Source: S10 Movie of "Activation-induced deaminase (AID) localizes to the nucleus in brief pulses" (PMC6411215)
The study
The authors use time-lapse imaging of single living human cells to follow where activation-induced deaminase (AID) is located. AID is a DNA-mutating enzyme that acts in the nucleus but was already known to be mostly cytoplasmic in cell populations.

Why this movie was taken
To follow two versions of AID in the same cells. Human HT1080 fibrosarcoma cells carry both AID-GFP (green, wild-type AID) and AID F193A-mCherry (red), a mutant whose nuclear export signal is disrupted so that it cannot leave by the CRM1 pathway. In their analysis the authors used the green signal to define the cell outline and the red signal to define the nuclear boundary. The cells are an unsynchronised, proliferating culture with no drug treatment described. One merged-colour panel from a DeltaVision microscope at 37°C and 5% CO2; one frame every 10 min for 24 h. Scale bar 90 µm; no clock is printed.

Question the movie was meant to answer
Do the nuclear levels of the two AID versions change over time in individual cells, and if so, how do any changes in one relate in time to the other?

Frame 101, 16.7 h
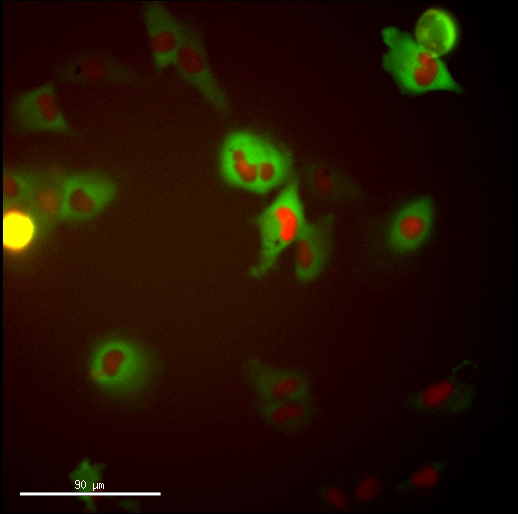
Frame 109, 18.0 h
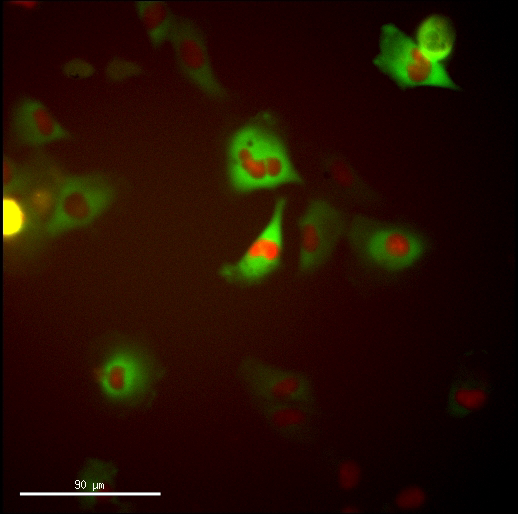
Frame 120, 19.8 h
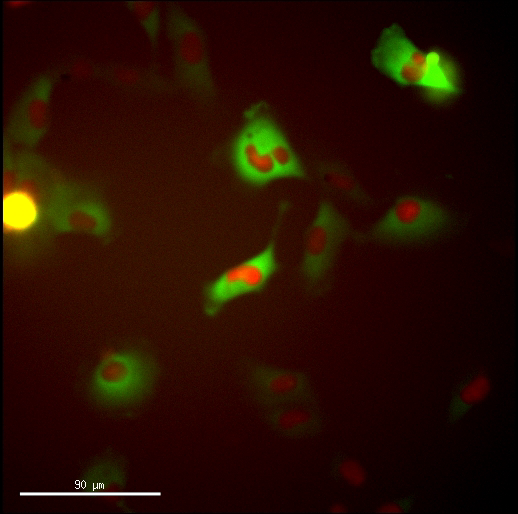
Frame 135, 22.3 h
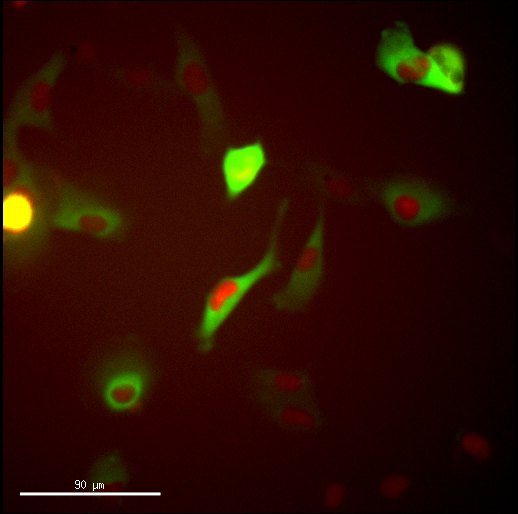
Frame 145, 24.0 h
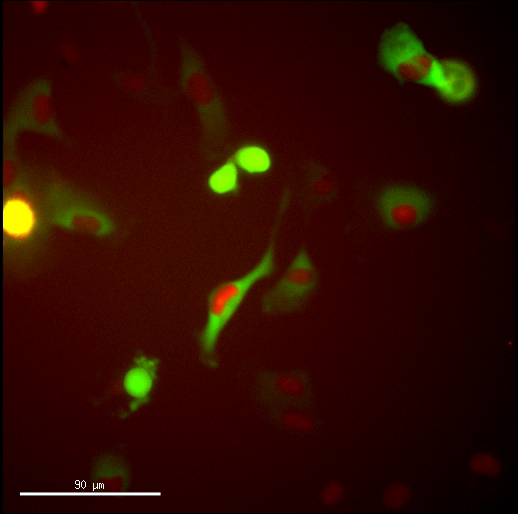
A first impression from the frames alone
One nucleus admits AID-GFP repeatedly, in bouts of under half an hour. Seen: after an earlier entry near 3.2 h and another at 5.0-6.0 h, the same nucleus stays AID-GFP-poor for many hours. It then fills near 18.5 h, 20.3-20.5 h and 21.5 h, clearing between bouts with little matching change in outline. The late cluster precedes this cell's mitosis. Inference: this cell has a persistent weakness or a repeating regulatory state. Clustering before division could mean an approach to G2, a failing envelope or growing mechanical load. One cell cannot show a true rhythm.

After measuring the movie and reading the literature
Parts of one nucleus leak AID separately
In one cancer cell with a divided-up nucleus, the enzyme AID entered seven times in a day, and in four of the seven the two nuclear parts opened or closed at different times, which fits brief leaks in each part's envelope better than one cell-wide signal, although no envelope marker was imaged.

Not tested, and stated first: these movies carry no envelope marker or inert nuclear reporter, so rupture is inferred. Nor could I compare lobed with oval nuclei or relate bouts to mitosis across cells.

AID mutates DNA in the nucleus but sits mostly in the cytoplasm. The first reader saw one lobed nucleus admit AID-GFP repeatedly, with a cluster before mitosis. The bouts are real: seven in this cell, separated by eleven quiet hours (frames 42-110), with peaks of nuclear/cytoplasmic GFP at 112 (0.77), 123 (0.84) and 130 (0.73) and a last partial one at 134, just before the cell rounds up.

That headline is ordinary for this paper. It reports 1-15 pulses per cell, some in quick succession, and no link to division. This cell is Cell 2 of Figure 5, and its cytoplasmic mCherry rise is in S7.

What I did not find there is that 'one nucleus' is at least two compartments. In quiet frames the satellite lobe reads 0.07 below the main lobe (sd 0.02). It opens first at 111 (+0.20), 122 (+0.51) and 134 (+0.21), and closes late at 37-39 (about +0.4); shifting the measuring disc by 3 px does not remove the three leads. That is 4 of 7 bouts. The other three (5-6, 20, 130-131) are in step, which speaks against a purely local cause. In S11, a cell with a fragmented nucleus has two bouts confined to the lower fragment (0.52 to 1.10, back to 0.51, then 0.85), while the upper fragment stays at 0.35-0.44.

A cell-wide timer should not separate compartments in one cytoplasm; a leak in one envelope would (inference). The red channel partly agrees: the export-deficient mutant drops in the opening satellite and rises in the cytoplasm, and whole-cell red stays within a few per cent at late-bout onsets. Against this, main-lobe red hardly falls in the late bouts, and the S11 upper fragment loses some red without gaining green.

In the same HT1080 line, cytoplasmic escape and return of a red nuclear reporter is the accepted sign of transient envelope rupture (PMC8657813), and repeated rupture of one nucleus is known (PMC13761373). So 'persistent weakness' is the better half of the reader's inference, applied to compartments. 'Little change in outline' holds for one late bout of four; the others come with 5-13% retraction, which leaves a mechanical trigger open.

The claim covers two cells only. Published pulses also occur in roughly oval nuclei. An inert NLS reporter with BAF or cGAS would decide: if the reporter stays nuclear through bouts, the rupture reading fails.

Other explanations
1. Regulated AID pulse (source paper's 'metronome intrinsic to individual cells'). For: 3 of 7 bouts in step; about 30 min duration; P53 link reported. Against: 4 of 7 bouts out of step plus 2 of 2 in the S11 cell. Compartments could differ in import or export capacity, which is not excluded. 15%.
2. Focus, thickness or overlap. For: single plane, retraction in 3 of 4 late bouts, weak main-lobe mCherry change. Against: satellite channels move oppositely, cytoplasmic mCherry rises, disc-position test holds. 6%.
3. Degradation of AID-F193A. Against: whole-cell mCherry within about 3% at onset of the late bouts; untested in early bouts. 2%.
4. G2/prophase permeabilisation: possible for the last bout (134) only; bouts at 0.7-6 h come more than 16 h before division. 2%.
5. Lobed nuclei leak more often than oval ones: untested. Published events occur in nuclei the scan shows as roughly oval (S10 track 1, frames 28-29; S11 frames 107, 138), so lobing is not required. This counts against the finding's lobed-nucleus idea as a general rule.

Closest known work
PMC6411215 (source, opened): same cell, same repeated pulses and synchronous mCherry loss; treats the nucleus as one compartment and offers no rupture explanation in the passages read.
PMC8657813 (nearest on mechanism; opened in part): HT1080 cells with mCherry-NLS; cytoplasmic reporter marks transient interphase envelope rupture and return marks repair. Same line and same red signature; no AID, no lobe-by-lobe timing in the passages read.
PMC13761373 (opened in part): repeated ruptures in blebbed MEF nuclei, 2.2±0.3 per bleb in wild type. Same recurrence; blebs rather than sealed lobes.
PMC6465242 (opened in part): micronuclear envelopes collapse, with failed interphase repair, in HeLa. Separate compartments too; here the satellite recovers repeatedly.
PMC8080619 (abstract only): micronucleus rupture frequent and irreversible. Vargas 2012 could not be opened.
LEFT AS NEW: in two cells showing AID pulses, nuclear compartments in one cytoplasm gain AID-GFP and recover out of step, and so the link from AID pulses to envelope leakage. One search for that link found none.

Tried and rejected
Automatic tracking to compare event rate with nuclear shape: recovers published events (S10 frames 20, 28-29, 32-35; S11 107, 138) but misses this cell's late bouts and gives segmentation and mitosis false calls, so no rates are reported. Watershed splitting failed when the satellite lost contrast; replaced by tracked discs and a position test. Frame-to-frame cell-area control failed. S8 and S13 snapshots uninformative. Time-to-mitosis test across cells not done: the movies opened have no cell-cycle score and only one such cell here.

